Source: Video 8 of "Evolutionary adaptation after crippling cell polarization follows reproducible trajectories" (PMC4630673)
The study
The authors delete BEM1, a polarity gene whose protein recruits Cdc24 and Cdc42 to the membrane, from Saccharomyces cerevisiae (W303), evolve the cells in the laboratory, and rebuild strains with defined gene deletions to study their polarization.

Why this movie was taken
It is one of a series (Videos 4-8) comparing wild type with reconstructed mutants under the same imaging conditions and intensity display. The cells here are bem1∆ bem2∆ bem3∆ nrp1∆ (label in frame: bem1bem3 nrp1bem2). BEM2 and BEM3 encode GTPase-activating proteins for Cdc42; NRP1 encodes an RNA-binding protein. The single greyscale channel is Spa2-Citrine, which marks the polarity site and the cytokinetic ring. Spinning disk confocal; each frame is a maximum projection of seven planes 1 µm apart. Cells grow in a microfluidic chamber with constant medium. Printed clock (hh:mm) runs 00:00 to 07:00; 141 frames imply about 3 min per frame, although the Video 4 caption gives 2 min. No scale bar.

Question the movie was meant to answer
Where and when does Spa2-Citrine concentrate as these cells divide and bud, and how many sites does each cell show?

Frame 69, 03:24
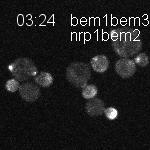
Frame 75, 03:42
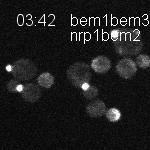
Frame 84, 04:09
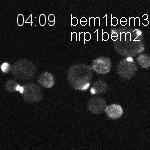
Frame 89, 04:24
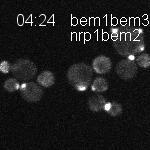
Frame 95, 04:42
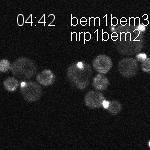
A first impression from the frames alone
Dominance passes back and forth between distant polarity sites for about an hour, with three foci present at 04:24. Frames: the first site is intense by 03:30, a rival brightens at 03:45-03:54, the first recovers by 04:00, the rival leads at 04:09-04:18, three foci coexist at 04:24, and the rival flank dominates again from 04:36. Winners lose and losers recover, which differs from one-way winner-takes-all. Knowledge: competition in Bem1-containing cells usually resolves within minutes, and oscillating polarity clusters have been reported when negative feedback is visible. Inference: weak positive feedback with delayed negative feedback, or near-balanced clusters in a very large cell, could give this alternation.

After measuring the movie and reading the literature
Two growth sites seesaw before a bud forms
In one very large mutant yeast cell, two spots about 12 µm apart swapped the lead three times in about an hour, one gaining as the other lost, before one of them grew into a bud.

A budding yeast cell normally settles on one polarity site and buds there. In one very large bem1 bem3 nrp1 bem2 cell, two bright Spa2 foci on opposite flanks coexist for about an hour and swap the lead three times before one becomes the bud.

What could not be tested comes first: there are no z data, no Cdc42 or Cdc24 signal, and I did not count every cell, so neither frequency nor cause is known.

The observation holds. The left focus is strong at 03:33-03:45, weakens as a right focus appears, recovers by 04:00, falls behind at 04:09, leads again at 04:21-04:33 and loses at 04:36; the right focus then buds. The caption covers part of both foci, so I masked it. The intensities are anticorrelated (r = -0.81; surrogate p = 0.0007), and their sum is steadier than either (CV 0.15 against 0.39 and 0.63). The 03:51 episode was only a near-tie. Three foci are present at 04:24.

Some measurements go against a simple exchange. The sum still ranges from 6,100 to 10,400, saturation may flatten it, and the third focus does not anticorrelate with the left one. The left site had also risen and faded in frames 18-28 without a comparable rival, and a Video 6 focus vanished and returned likewise.

Drift is unlikely, since cell-body brightness is flat and unrelated to either focus, but a rocking cell is not excluded.

Similar antiphase appears in 2 of 4 other movies opened, one hand-picked cell each (r = -0.68 and -0.71). Wild type and bem1 were sampled in only 16 frames each, so absence there is untested.

The best explanation is competition for a shared pool between nearly equal clusters in a large cell. Whether noise or delayed negative feedback flips the lead is undecided: there are few swings, with peak gaps of 18 and 27 min. Feedback through Cdc24 phosphorylation is an unlikely source, as phospho-mutant effects depend on BEM1; this is inference.

The paper counts spots and mentions competition. Figure 4A appears to show this very cell, left focus arrowed, right unmarked. Reversals are not described in what I read. The nearest paper I opened reports ineffective competition in large cells and oscillating peaks when Bem1 is present. What remains new is the antiphase exchange without Bem1: a clear new case of a known kind. Fast 3D imaging of many cells would settle its frequency and cause.

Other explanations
1. Sites that switch themselves off through delayed negative feedback, with or without competition (about 30% as the main driver). For: losers recover; the rise and fall without a strong rival; oscillating peaks are reported in Bem1-containing cells. Against: no stable period; Bem1 and two GAPs absent; Cdc24 phospho-mutant effects depend on BEM1. This rival and the best reading can both be true.

2. Focus drift or a rocking cell (about 5%). For: seven planes 1 µm apart in a large cell. Against: cell-body intensity flat and unrelated to L or R (r = -0.18, 0.07); R ends as a bud. Not excluded without z data.

3. One cluster moving along the cortex, or foci of neighbours (about 3%). Against: both visible together at fixed places, no cell visible next to L, R grows into this cell's bud.

4. Caption overlay, saturation, repeated frames or chance (about 2%). Against: text masked, no identical consecutive frames, surrogate p = 0.0007. Saturation may flatten the sum but does not create antiphase.

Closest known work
Nearest, opened: PMC8116050 (passages). Same: large yeast cells hold several sites, competition becomes ineffective, and it states that Cdc24-phosphorylation feedback can make the protein amount at each peak oscillate. Differs: Bem1-GFP in cdc12-6 cells with Bem1 present. Left as new: antiphase reversals of Spa2 between fixed sites in cells without Bem1.

Opened: PMC4728132 (passages). Coexistence about 1.5 min in controls, about 7 min in slow-exchange strains; Spa2 at winner and loser; winners may oscillate or vanish with polarity moving elsewhere. Differs: Bem1 present, much shorter.

Opened: PMC5386590 (passages). Bem1 promotes Cla4 phosphorylation of Cdc24; phospho-mutant effects depend on BEM1. No multi-site dynamics in what I read.

Opened: PMC7328677 (review, passages). Delayed negative feedback gives oscillating or wandering Cdc42.

Not opened: PMC10579396, on redundant polarisation after BEM1 loss, which could contain related dynamics; PMC11259211, periodic Cdc42 cycles at fission yeast ends. Howell 2012 and Kuo 2014 were seen only as cited.

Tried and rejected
Caption text as a false signal (masked; signal remains). Global brightness change (cell body flat). A single moving cluster (positions fixed). Repeated frames (no identical consecutive frames). A regular period (gaps 18 and 27 min; not claimed). Three-way competition (third focus not anticorrelated, ROI contaminated). A strictly constant total (sum ranges 6,100-10,400 and R later exceeds it). Behaviour unique to the quadruple mutant (similar antiphase in one cell each of Videos 6 and 7). A takeover at 03:51 (near-tie only). Absence in wild type and bem1 (16 frames each; untested).

